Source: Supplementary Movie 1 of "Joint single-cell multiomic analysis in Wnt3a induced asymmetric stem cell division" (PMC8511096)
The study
The authors develop a method (SET-seq) to profile histone marks and RNA in the same single cell, and apply it to mouse embryonic stem cells (mESCs) given a localized Wnt3a signal from Wnt3a-coated beads.

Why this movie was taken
Cells were seeded sparsely with beads to favour contact between one cell and one bead. From about 4 h after seeding, cells connected to one bead were followed live on a DeltaVision Elite microscope until they were picked for sequencing. mESCs are the ES-E14TG2a line in medium with LIF; no knockout is stated for this movie. The view is a single greyscale panel of transmitted (white) light, with no fluorescent marker shown. Neither cells nor beads are labelled in the frames. The printed clock runs from 00:00:24 to 03:30:22 (h:min:s) over 43 frames, about 5 min apart if evenly spaced. Scale bar 25 µm.

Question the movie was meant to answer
How does a cell connected to a bead behave over the recording, and where is the bead relative to the cell material over time?

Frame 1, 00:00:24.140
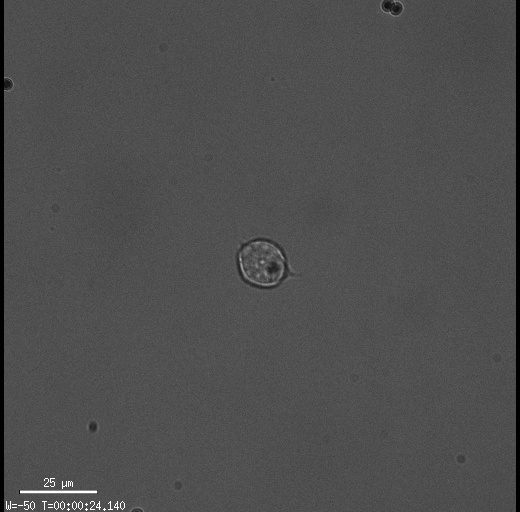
A single mouse embryonic stem cell sits alone here, with what is probably one Wnt3a-coated bead on it. LIF in the medium supports self-renewal through STAT3. Wnt3a binds Frizzled and LRP5/6 and restrains the β-catenin destruction complex, so β-catenin can accumulate and enter the nucleus. Because the ligand is fixed to a bead, the cell receives it at one patch of membrane. In other work, mESCs catch such beads with thin protrusions, reel them in, and often divide with the spindle aligned to the bead, leaving the bead-side daughter more stem-like. The experiment asks whether that asymmetry reaches chromatin and RNA, so the movie must establish which cell keeps the bead.

The cell is now rounded and compact, about 16 µm across, with a granular interior and no neighbour in contact. About 4 h after seeding, it has barely spread. It extends a short, tapering process from one side, probably an actin-based protrusion or retraction fibre. The dark, blurred body just inside that same side resembles the free beads nearby, so it is probably the bead, above or below the focal plane; one view cannot separate surface attachment from uptake. The roundness could reflect weak adhesion or approaching mitosis, but I see no metaphase plate. Wnt signalling itself is not reported here.

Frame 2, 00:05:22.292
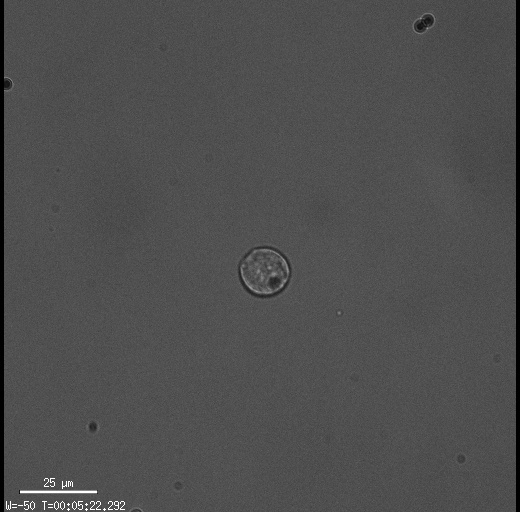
The cell has withdrawn its process and become almost perfectly round, so it now has no visible extension that could anchor it or search for a ligand. Cortical actomyosin tension is probably pulling the membrane into a sphere while adhesion stays weak. The cell has also shifted about 3 µm while debris on the dish held still, so the cell itself moved. Release of a tethering fibre would fit both changes, but five minutes between frames hides whether the process was reeled in, detached or left the focal plane. Pre-mitotic rounding remains possible, though the granular interior still shows no metaphase plate.

The probable bead travels with the cell and stays off-centre on the same side, its bearing turned by roughly 20°. The cell may have rolled slightly, or the bead may have slid along it. A free bead pair drifted over 10 µm meanwhile, which supports this bead being held, by surface binding or uptake. Any Wnt3a input therefore probably remains one-sided.

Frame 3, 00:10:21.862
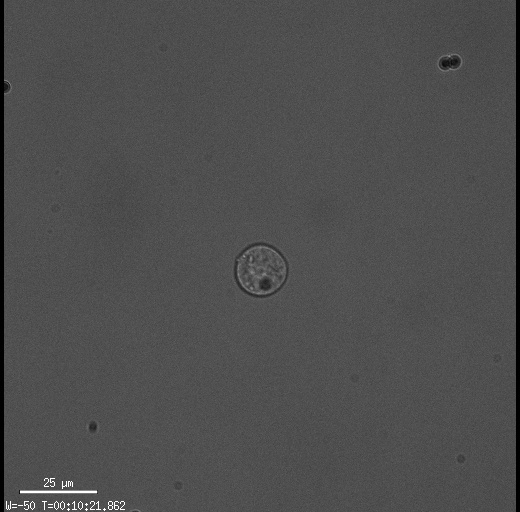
The cell keeps hold of its probable bead but carries it to a new bearing. The bead has swung about 30° around the cell's centre, while its distance from that centre stays near 5 µm, well inside the roughly 8 µm cell radius. A whole-cell turn on a weak adhesion would produce this, as would cortical flow dragging receptor-bound ligand, or movement of an internalised bead. The cytoplasmic granules cannot be matched across five minutes, so these remain unresolved. The turn does mean the bead is not fixed relative to the dish, and any Wnt3a-facing side of the cell may be reorienting.

The cell itself has moved only about 1 µm and stays spherical, with no spreading and no clear new process beyond a tiny irregularity on the rim opposite the bead. The free bead pair drifted about 15 µm, which again argues that this bead is held. No metaphase plate or elongation is visible, so mitotic entry has no new support.

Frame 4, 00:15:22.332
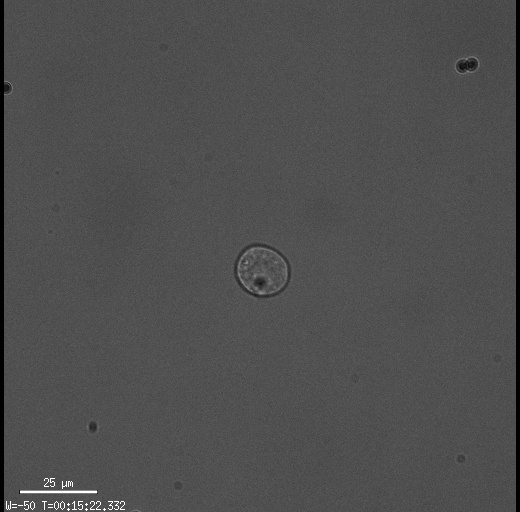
The cell is relaxing from a near-perfect sphere into a slightly lopsided oval, flatter on two opposing flanks, so tension around its cortex is probably no longer even. Local actomyosin contraction or a first patch of adhesion could cause this, as could a tilt of the cell. It has not spread and its centre has barely moved, while the small rim irregularity has gone without growing into a protrusion.

The probable bead stays with the cell but has swung roughly another 25° around its centre and now lies about 4 µm from it. That slight inward shift is close to measurement error. The bead also looks more blurred, so it may have changed height as the cell rolled or as the cortex carried it; uptake remains possible. The granules look finer and the middle smoother, which could be refocusing. Without a metaphase plate or furrow, the mild elongation is not evidence of division.

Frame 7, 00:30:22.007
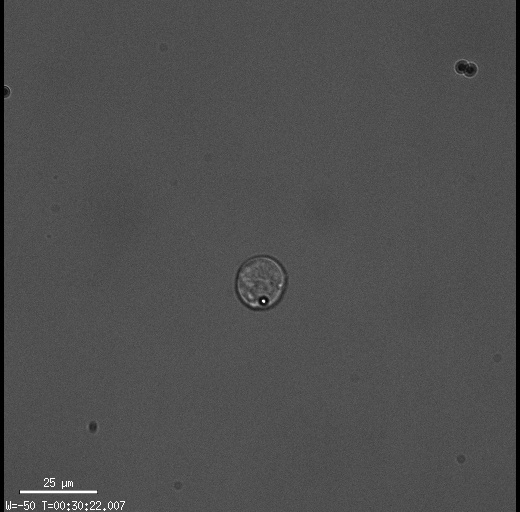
The cell is probably rolling on a weak attachment and carrying its bead round with it. Up to about 20 minutes the bead kept swinging in the same direction as before, by roughly another 25°. Over the next five minutes it jumped back by about 65°, moved outward from about 4 to 6 µm from the cell's centre, and changed abruptly from a blurred body to a sharp, refractile sphere. By 30 minutes it had turned about 20° in the original direction again. Still debris and free beads kept their focus, so the captured bead itself changed height. The sharp optics strengthen its identification as a bead, though a swap with another object cannot be fully excluded.

The slow one-way swing over the first 20 minutes, about 25° every five minutes, would fit steady cortical flow as well as slow turning of the whole cell. The sudden reversal with a height change fits a roll or tumble better, although movement after uptake remains possible. Either way, the Wnt3a-facing side keeps reorienting. The cell shifted about 4 µm without spreading. Its oval long axis keeps changing direction, so the earlier lopsidedness was probably transient deformation or tumbling rather than a first adhesion. No metaphase plate or furrow is visible.

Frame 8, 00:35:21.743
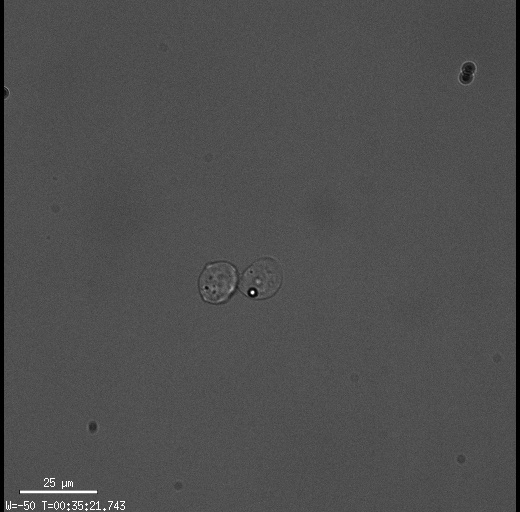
The cell has divided. Within five minutes, one sphere about 17 µm across has become two rounded bodies about 13.5 µm across, meeting at a narrow contact. Those sizes nearly conserve total volume, which favours equal cytokinesis over a second cell drifting in. An actomyosin ring driven by RhoA, positioned by the anaphase spindle, probably cut the cell, though furrowing fell between frames. A midbody bridge may persist at the contact, but abscission cannot be judged. The earlier roundness was therefore probably mitotic rounding, so I gave weak adhesion too much weight, and the missing metaphase plate was uninformative.

One daughter keeps the bead, while the other shows none, so any bead-bound Wnt3a is now probably delivered unequally. The bead lies on that daughter's flank, skewed toward its sister rather than at the far pole. This gives no clear sign of a bead-aligned spindle, although rolling during division could have hidden one. Daughter fates are not reported here.

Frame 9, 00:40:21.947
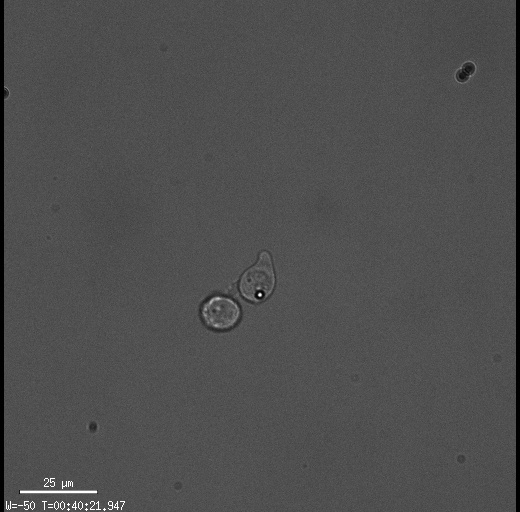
The bead-holding daughter has left its mitotic rounding and polarised, while its sister stays round. It has become pear-shaped, sending out a blunt lobe about 8 µm long on the side away from the bead. The lobe could be an actin-driven protrusion as the cortex softens after division, or a pressure-driven polar bleb; whether it persists should help distinguish them. Because it points away from the bead, it does not look like reaching for Wnt3a.

The bead-free daughter has swung nearly 10 µm around its sister, which moved under 2 µm and is probably better anchored. It now shows a thick, blurred rim, so it may sit higher. Their former narrow contact has opened into a small gap, where faint wispy material could be membrane strands or midbody remnant; completed abscission is unproven.

The bead keeps roughly the same angle to the sister, so the pair probably pivoted together without the bead sliding. Any bead-derived Wnt3a remains one-sided and confined to one daughter.

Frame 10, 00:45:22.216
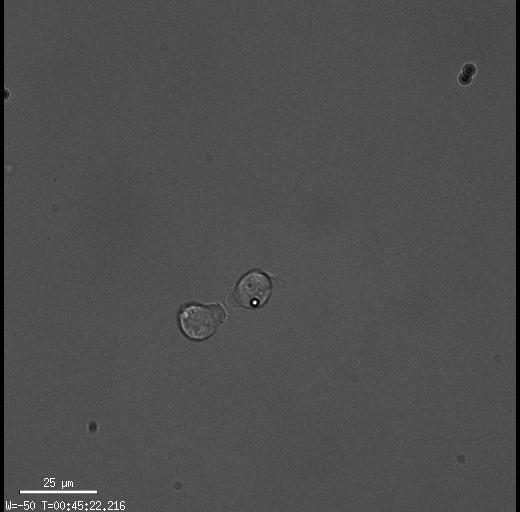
Both daughters now put out lobes on the sides facing each other, while their main bodies move apart from about 15 to 21 µm between centres. The bead-free daughter has left its rounded state, extending a broad, blunt lobe toward its sister as its body shifts about 8 µm away. The bead-holding daughter has withdrawn its earlier lobe and formed a fainter, thinner one facing its sister. The two lobes nearly touch, so the daughters may be pulling against a residual midbody bridge or membrane strands, or sending protrusions toward each other; no continuous bridge is resolved.

Loss of the first lobe within five minutes fits a transient bleb or a protrusion that failed to adhere, so my reading of it as polarisation was premature. Wisps beside the bead-holding daughter could be retraction fibres.

The bead stays in focus with this daughter, about 4 µm off-centre and still roughly 60° from the sister direction. The new lobes therefore point toward the sister more than the bead, and the bead-free daughter still shows no contact with it.

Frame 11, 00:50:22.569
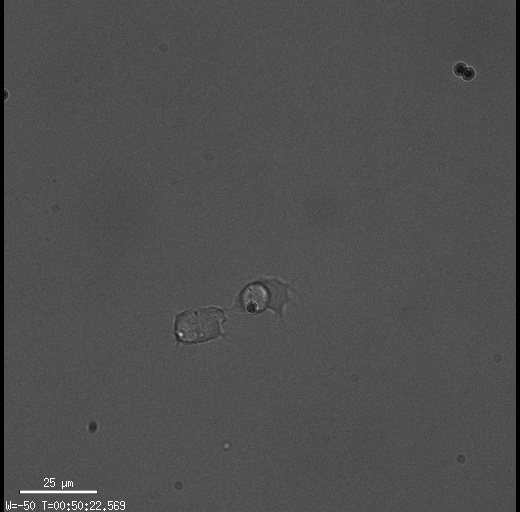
Both daughters are now spreading on the dish, re-establishing adhesion after mitosis. Integrin attachments and Rac–Arp2/3-driven actin growth probably do this. The bead-free daughter has lost its thick rim and flattened into a four-cornered shape with short spikes. Its sister-facing edge curves inward between two corners, as expected for a contractile edge between anchored points. The bead-holding daughter spreads less evenly, keeping a dome about 9.5 µm across, which probably contains the nucleus, while a thin, spiky lamella reaches about 8 µm away from its sister. The wisps I read as retraction fibres lay on that side, so they may have been its early margin.

The bead stays at the dome's edge, opposite neither sister nor lamella, about 3.5 µm from the dome's centre. It turned dark while still debris kept its focus, so its height probably changed as the cell settled. The lamella again extends away from the bead, giving no sign of Wnt3a-directed protrusion. Separation holds near 20 µm, with faint strands still between the daughters.

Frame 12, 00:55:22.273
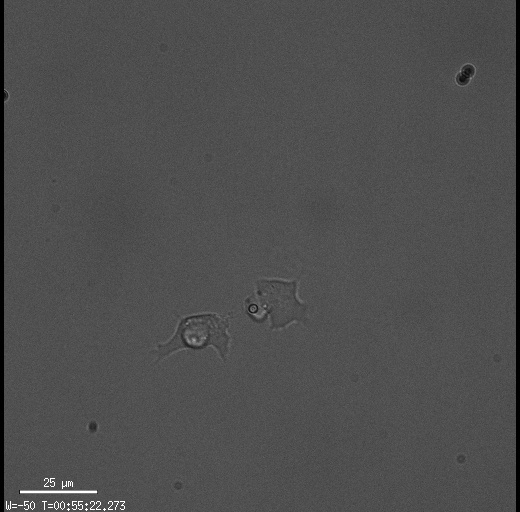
The bead-holding daughter has spread away from its bead, carrying most of its cytoplasm into a flat, jagged sheet about 17 µm across on the side away from its sister. The bead moved less than 1 µm and stays in a small rounded lobe, about 7 µm wide, at the sister-facing edge. Lamellar actin growth anchored by new integrin adhesions probably pulled the body outward, leaving the lobe as a trailing region. The bead now sits about 9 µm from the sheet's centre, roughly in line with the sister, because the cell redistributed around it. The earlier dome emptied too readily to be taken as the nucleus's fixed position.

The bead-free daughter has done the reverse, gathering into a dome about 10 µm across while keeping its curved sister-facing margin and extending a long, tapering process away. Contractility on persisting adhesions probably explains this. The daughters' centres are farther apart, and the strands between them are no longer clear.

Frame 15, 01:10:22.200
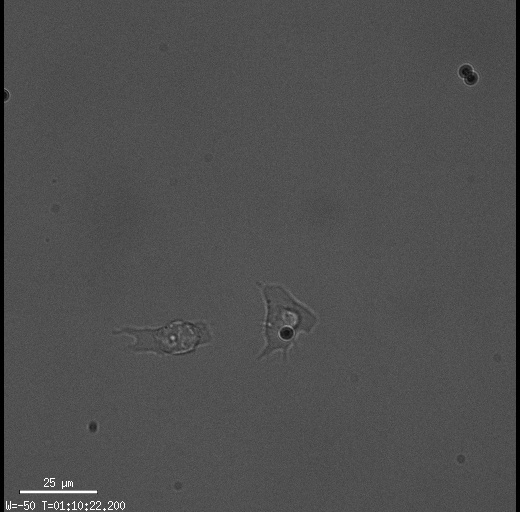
The daughters have lost their visible connection and moved apart in one step. At about 60 minutes a taut strand, roughly 11 µm long with a small swelling, joined their facing sides. Five minutes later it was gone and their centres had separated from roughly 28 to 37 µm, where they have stayed. The swelling fits a midbody, which ESCRT-III would cut, but abscission only half an hour after division would be early, since naive mESCs take about 8 h on average (PMC7594744). Because the strand vanished in the same interval as the separation, a bridge or membrane tether snapped or detached by traction is at least as likely. The bead-holding daughter was left with a bright nub and a short spike on her sister-facing edge, possibly a remnant of the strand.

The bead-free daughter has stretched to about 32 µm, with a forked sheet leading away from its sister. Its rounded centre with a bright inclusion is probably an interphase nucleus with a nucleolus.

The bead-holding daughter has reabsorbed the bead's lobe, supporting a trailing region, and spread into a triangle. Its bead travelled about 13 µm and now lies within the outline, 4–5 µm from the centre and roughly perpendicular to the sister. Surface transport by actin flow or carriage after uptake could do this; the bead's focus shift suggests a height change. New spikes near the bead do not establish a Wnt3a response.

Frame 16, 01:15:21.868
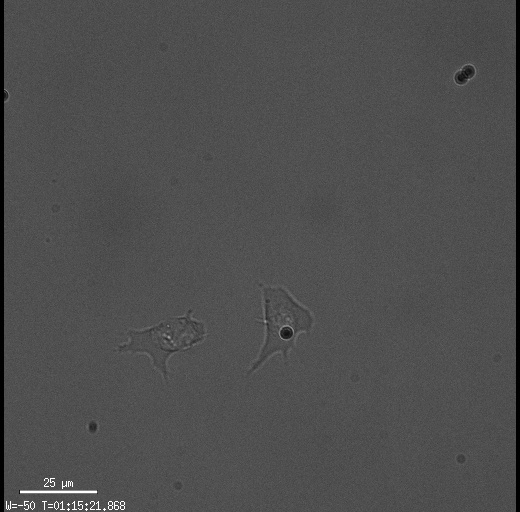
Both daughters are now exploring the dish more than travelling, their bodies staying roughly 37 µm apart. The bead-free daughter has reshaped its forked leading sheet and extended a new tapering arm, about 8 µm long, from its flank, while its sister-facing margin has drawn back about 2 µm. Becoming multipolar in this way suggests that competing Rac-driven protrusions have not yet settled on one front.

The bead-holding daughter keeps its triangular spread but lengthens one basal corner by about 5 µm into a pointed process, with its edges curving inward between probable adhesion sites. Fine spikes again project from its sister-facing edge, close to where the strand's possible remnant lay, and are too short to show contact-seeking.

The bead has not measurably moved, although a free bead pair turned by nearly a right angle. The bead is therefore probably coupled to a quiet central part of the cell, on its surface or inside. Its earlier 13 µm journey has paused, and the growing process does not originate at the bead.

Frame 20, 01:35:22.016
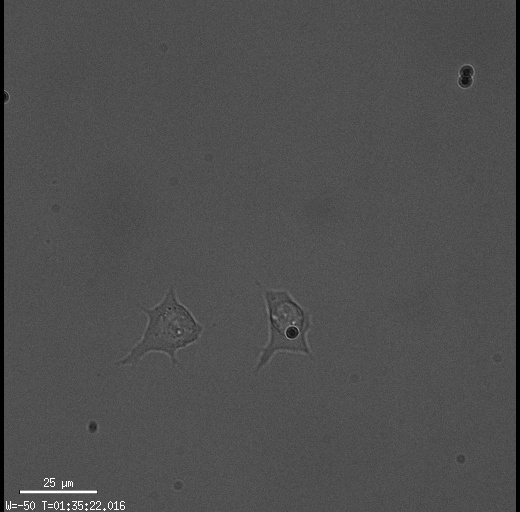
Both daughters keep remodelling their adhesions without travelling, and the bead now sits beside the nucleus of the daughter that holds it. That nucleus has become clear as an oval about 10–11 µm across with internal bodies that are probably nucleoli, and the bead touches or overlaps its edge. The bead shifted only about 2 µm, so the "quiet central part" is probably the perinuclear region. Dynein could carry an internalised bead there, but a bead resting on the membrane above would look the same.

Around it, this daughter extended a pointed process away from its sister and largely withdrew it by 95 minutes. Its long basal corner shortened, then regrew, while a lamella filled out beyond the bead. Such cycles probably reflect competing Rac-driven protrusion and RhoA-driven contraction.

The bead-free daughter drew in its forked sheet and became star-shaped, raising a new arm from its opposite flank. Since it is similarly restless, these protrusions cannot be attributed to Wnt3a.

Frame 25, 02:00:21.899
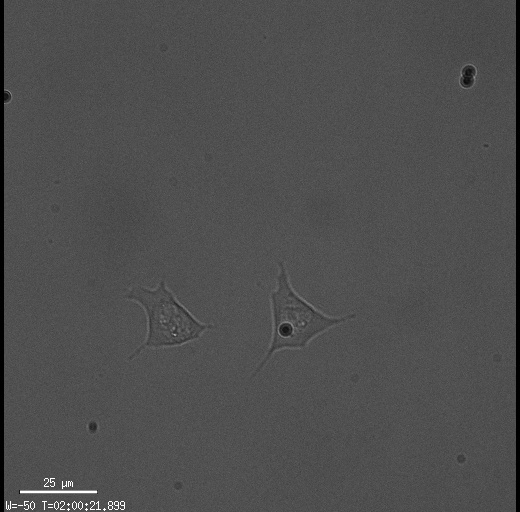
The bead-holding daughter has stabilised a protrusion, in contrast to its earlier cycles of extension and withdrawal. Within about 10 minutes it pushed a long arm away from its sister, advancing roughly 15 µm and briefly forking at the tip. That tip then stayed nearly still for 15 minutes while the base filled into a tapering sheet. Actin polymerisation probably drove the advance, with new adhesions and perhaps microtubules then holding it. Inward-curved edges between its corners fit contractile tension, and in the last five minutes another corner lengthened by about 6 µm.

The bead was less quiet than its net shift of about 2 µm suggests. In the first five minutes it moved about 3 µm and lay within the outline of the nuclear oval; it then backed toward the oval's edge and wandered by 1–2 µm per interval. Lying over the oval suggests that it sat above or below the nucleus, which a bead on the membrane or inside the cell could do. The probable nucleoli now lie on the arm side of the bead, so the nucleus may have moved toward the arm, although flattening has blurred its outline. The arm points away from the bead, giving no support for Wnt3a-directed growth.

The bead-free daughter sent a thin spike toward its sister, partly withdrew it, and rebuilt a jagged sheet on the opposite side. The sisters remain about 40 µm apart.

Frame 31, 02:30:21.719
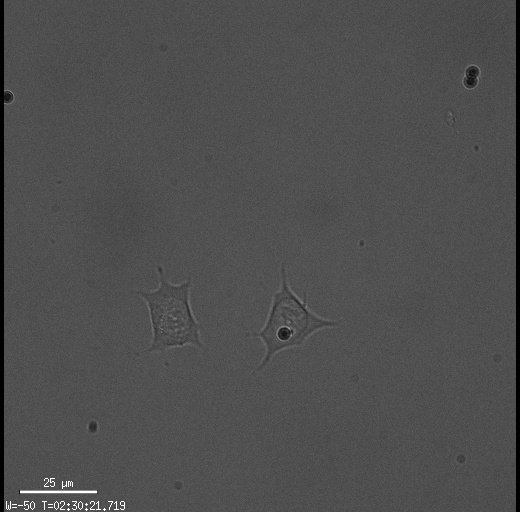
Neither daughter commits to a direction of travel; both shuffle their adhesions around nearly stationary centres, still just under 40 µm apart. The bead-free daughter lost its sister-facing point within about 10 minutes, then formed corners on either side of it and became four-sided, probably as old adhesions released and new ones took the contractile load.

The bead-holding daughter's outward arm persists but has shortened by about 4–5 µm, so it was only temporarily stable. A new corner grew toward its sister, briefly sending out a thin filopodium-like spike that has since largely withdrawn, without contact.

The bead shifted only about 1–2 µm and stays at the edge of the nuclear oval, which is distinct again and gives no support for my suggested nuclear movement toward the arm. A dark granule appeared about 5 µm from the bead and closed to its rim over 20 minutes. Microtubule-based vesicle transport toward a perinuclear, internalised bead could do this, but so could surface debris carried by actin flow, so uptake remains unproven.

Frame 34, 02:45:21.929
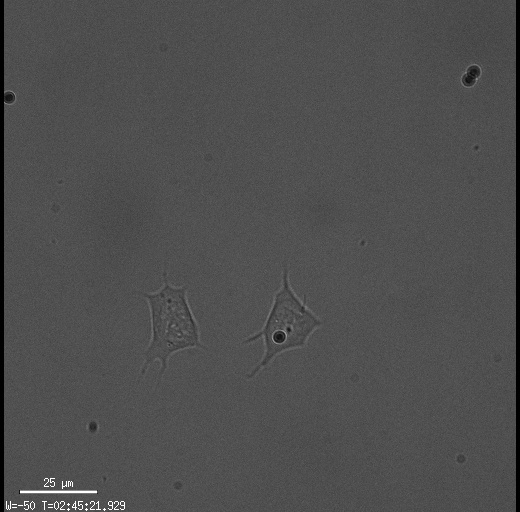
Both daughters keep exchanging one set of adhesions for another without travelling, their centres still just under 40 µm apart. The bead-holding daughter has withdrawn its outward arm by a further 6 µm in small steps, leaving a blunt corner. Its basal arm lengthened by about 3 µm, and in the last five minutes a slender process about 6 µm long grew toward the sister, probably as actin growth shifted to the side that had just lost its spike.

That process emerges beside the bead, but the bead-free daughter is equally active: it sent a thin spike toward its sister that vanished within five minutes, then built two prongs on its basal side. Wnt3a guidance therefore has no clear support.

The bead drifted about 2 µm, ending closer to the sister-facing edge. The granule that had reached its rim now lies clear of it, and similar granules have appeared in the bead-free daughter, so its approach was probably ordinary traffic or debris and no evidence of uptake.

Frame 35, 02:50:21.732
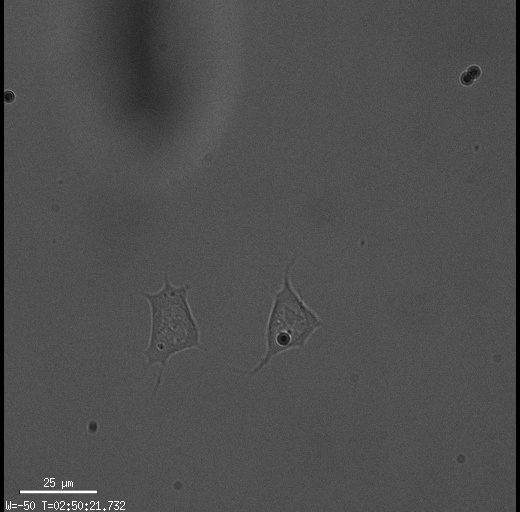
Both daughters are still swapping protrusions around nearly stationary bodies, so the process that emerged beside the bead gained no lasting hold. The bead-holding daughter has lost that 6 µm process within five minutes, leaving a smooth sister-facing edge. Failed adhesion followed by actomyosin-driven withdrawal would explain this. Its basal arm now ends in a faint filament about 7 µm long that bends toward the sister without contact, while the opposite arm has lengthened by about 4 µm into a thin, curved tip. The bead-free daughter kept one of its two basal prongs and withdrew the other, so such turnover again does not depend on having a bead.

The bead moved back about 1.5 µm from the sister-facing edge, undoing most of its recent drift. It therefore did not follow that protrusion and still jitters near the nucleus.

The large blurred shadow nearby is probably the picking capillary above the focal plane. Neither cell rounds or detaches, so I see no clear response to it.

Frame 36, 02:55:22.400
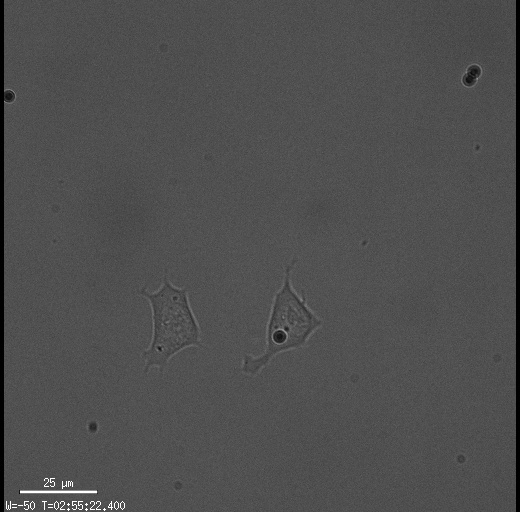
The bead-holding daughter has converted a thin extension into a broader foothold. Its basal arm, which ended in a faint filament, now carries a flat, forked foot about 6 µm wide, turned partly toward the sister. The filament probably served as a scaffold along which Rac–Arp2/3-driven actin filled in a lamella, with new adhesions holding it, although five minutes hides the sequence. The opposite arm shortened by about 2 µm, so the cell's protrusive activity may be shifting between ends.

The bead moved about 1.5 µm toward the sister-facing edge, reversing its last step. The nearby granule shifted by a similar amount and kept its spacing, as if local cytoplasm or cortex moved both. The foot lies over 10 µm from the bead, so this is not clear evidence of Wnt3a guidance.

The bead-free daughter withdrew its remaining long basal prong by about 7 µm, leaving short corners. Both daughters remain attached after the probable capillary's departure, so neither was picked here.

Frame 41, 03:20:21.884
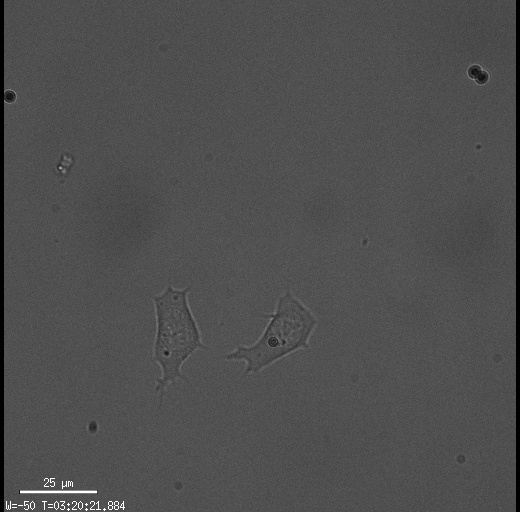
The bead-holding daughter is shifting its spread area toward its sister. It withdraws its apical arm by about 9 µm and extends then loses about 6 µm of its outward corner. Meanwhile the basal arm fills into a broad sheet and ends in a pointed prong, leaving roughly 7 µm to the sister, half the earlier gap. New adhesions there, with actomyosin contraction elsewhere, probably drive this. A thin filopodium-like spike also persists on the sister-facing edge for several minutes.

The bead moves about 3 µm and stays beside the nucleus, now on the prong's side. In the last five minutes it turned smaller and paler while free beads kept their focus, so it probably changed height. Cell thickening, rolling over the surface or deeper uptake would all fit. The prong began well away from the bead, so Wnt3a guidance is still unproven.

The bead-free daughter narrows and, after one failed attempt, extends a forked basal arm, so remodelling again needs no bead.

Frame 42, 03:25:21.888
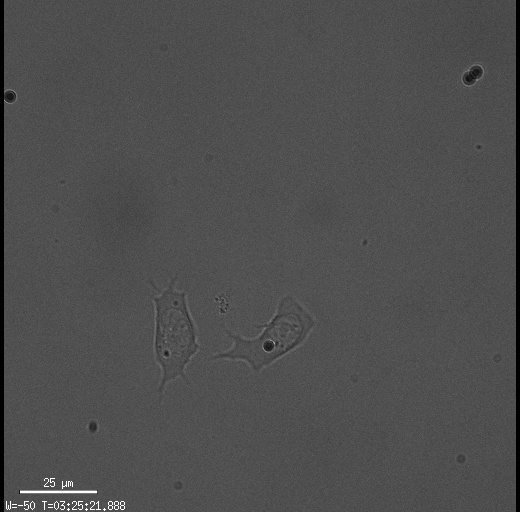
The bead-holding daughter is pushing further toward its sister, and its foothold is becoming a branched leading front. The prong advanced about 5 µm and tapered, while a new thin spike rose from a corner beside it, probably as actin polymerised at competing tips. The sister's facing point drew back about 2 µm, yet the gap still narrowed from roughly 7 to 3–4 µm. I see no contact, and retraction by the sister gives no sign of mutual attraction.

The bead shifted about 2 µm toward the prong, darkened again and regained part of its apparent size, while the nucleus beside it sharpened into a clear oval. The bead's paler phase is therefore reversing, as expected for a height change from local thickening or rolling, and it does not favour progressively deeper uptake. The bead remains over 15 µm from the prong's tip, so transport with the spreading cytoplasm fits better than the bead leading the way.

The bead-free daughter grew two thin apical spikes and simplified its basal arm. The granular clump between the sisters is probably drifting debris, since a similar clump vanished elsewhere.

